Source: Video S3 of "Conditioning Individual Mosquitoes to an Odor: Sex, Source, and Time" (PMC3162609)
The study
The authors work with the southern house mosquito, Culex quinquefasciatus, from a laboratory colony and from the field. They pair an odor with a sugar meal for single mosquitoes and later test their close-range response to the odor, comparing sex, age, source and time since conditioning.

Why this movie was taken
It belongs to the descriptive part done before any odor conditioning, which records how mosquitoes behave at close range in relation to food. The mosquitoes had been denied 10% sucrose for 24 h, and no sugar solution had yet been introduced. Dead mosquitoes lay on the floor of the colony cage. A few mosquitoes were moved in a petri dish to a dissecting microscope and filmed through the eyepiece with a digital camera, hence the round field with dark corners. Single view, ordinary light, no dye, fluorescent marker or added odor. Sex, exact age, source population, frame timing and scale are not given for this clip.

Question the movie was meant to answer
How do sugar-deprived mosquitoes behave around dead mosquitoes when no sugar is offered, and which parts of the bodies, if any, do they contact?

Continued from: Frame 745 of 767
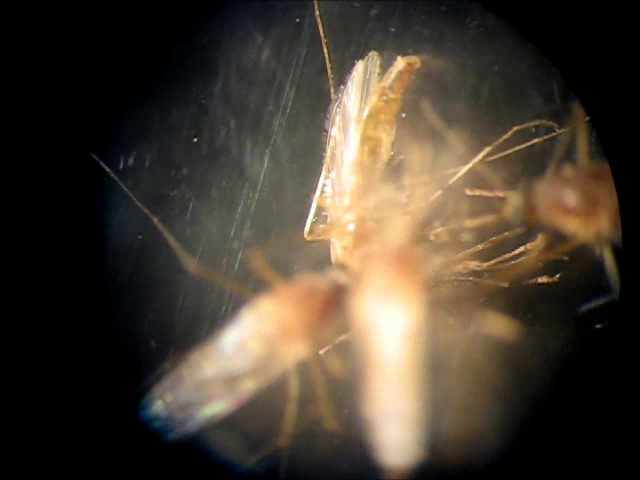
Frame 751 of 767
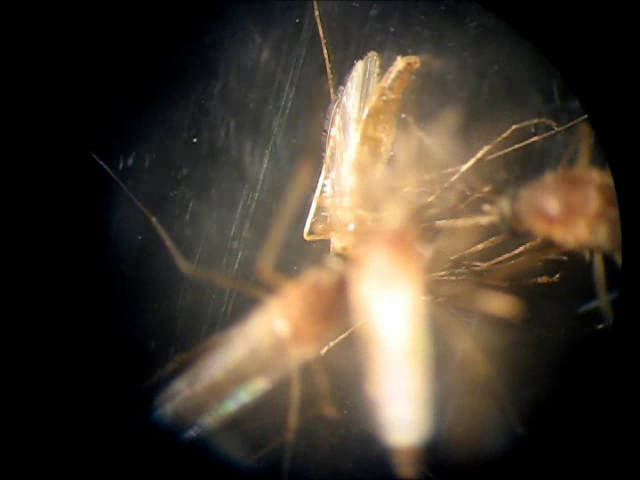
The earlier male drives farther over the carcass, and the latest male keeps his place beside him instead of yielding. The earlier male surges forward at once, repositioning a leg on his outer side, then largely holds. His blurred head and mouthparts now lie over the thorax toward the base of the abdomen, and a branched blur beyond them is probably his plumose antennae. This fast approach and stop fits contact-guided sampling by a sugar- or water-hungry insect, and shows that the neighbor's closeness does not stop him.

The latest male edges forward slightly, then late on unfolds his nearer foreleg and reaches it toward the carcass's wing edge. He may be seeking a foothold or bracing in the crowd, or testing cuticle with tarsal taste hairs. His advance weakens my suggestion that his neighbor's approach pushes him back.

The plain-antennaed visitor also moves slightly closer, with its forward appendages shifting. The carcass's trunk stays still, and the mouthpart tips are obscured, so drinking remains unproven.

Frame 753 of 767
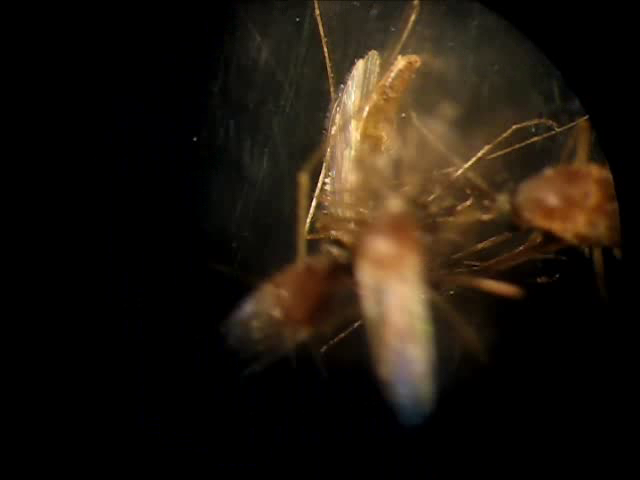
All three live mosquitoes stay at the carcass, and the two males shift their footing as they keep inspecting its front half. The earlier male moves slightly farther forward, his thorax and wing tips advancing together, so his last halt was brief. The latest male keeps facing the carcass but swings his nearer foreleg inward until it stands close to the wing edge. He may be bracing himself in the crowd or testing cuticle with tarsal taste hairs, with sugar or water hunger probably holding both males there.

A thin appendage newly lies beyond the carcass's abdomen tip. It is probably a leg, but its owner is out of view, so another visitor is possible but unproven. The abrupt dimming hides the latest male's outer legs, so their disappearance is not withdrawal.

The plain-antennaed visitor stays, and the carcass's wings and abdomen hold still. The males' mouthpart tips remain obscured, so feeding is still undemonstrated.

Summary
Sugar-deprived *Culex quinquefasciatus* search by walking and probing. In mosquitoes generally, antennae and palps detect odor, while taste hairs on the tarsi and labella judge surfaces on contact.

At frame 1, a probably male carcass lies alone. By frame 77, a live visitor, probably female, has climbed along its abdomen with its proboscis directed at the thorax. It works there while the carcass is turned passively (77–139) and another mosquito's leg appears briefly nearby, backs away and returns (139–233), then walks off (275–293). After a short gap, a male and a plain-antennaed mosquito arrive (359–363). The male repeatedly advances on the head and front thorax and withdraws (415–533). The plain-antennaed visitor instead holds its proboscis tip against the underside of the front thorax (about 499–633). A second male appears beside the first from about 489 and is in full view by 545, so three live insects face the carcass's front half until near the end. The males' shifts in position (705–751) fit mutual disturbance only at times; by 753, the earlier male's body lies over the thorax.

Hunger or thirst probably drove this persistence. The carcass never acted on its own.

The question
The movie largely answers the question. With no sugar offered, live mosquitoes approached, climbed over and repeatedly inspected a dead one. Attention centered on the thorax (57–233), then the head and front thorax (415–745), with the earlier male reaching toward the base of the abdomen late (751–753). The first visitor passed over the abdomen with its proboscis already directed at the thorax, and tarsi probably touched the thorax, abdomen base and wing edge.

Bodily contact is well supported by the climbing and the carcass's movement. Proboscis contact is probable for the first visitor and well supported for the plain-antennaed one, whose tip and the thorax edge were sharp together and kept their relative position for roughly 130 frames. The males' tips were blurred or hidden. Piercing and drinking are not shown for any of them. One carcass, without fed controls, cannot show that hunger caused this or that the front half is preferred.

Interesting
1. One visitor held its proboscis on the underside of the front thorax, near the front leg bases, until the earlier male's lunge (637–661), and others converged there. Moisture, sugar residue or hemolymph could attract them. *Anopheles stephensi* females probe caterpillars and drink their hemolymph, as reported earlier for *Culex* and *Aedes*, but far fewer chose dead caterpillars than live ones [PMC4220911]. Contact is fairly sure; the cue and any drinking are guesses. Comparing fresh, dried, washed and neck-sealed carcasses, some dye-loaded, and checking crops for dye, would test this.

2. Live mosquitoes may affect one another. The group grew to three, and the males exchanged positions (705–713), yet later pressed in together (729). This could mean local attraction, disturbance or chance; confidence is low. Arrivals at a carcass alone could be compared with those at one beside a caged live mosquito, and contacts tracked from a side view.

3. At least two males investigated a probable male carcass. Since male mosquitoes do not take blood, sugar or water seeking is plausible, but residual body odors or sexual interest could contribute. Male identity of the visitors is fairly sure; motive is not. Offering male, female and solvent-washed carcasses to fed, water-deprived and sugar-deprived males would separate these.

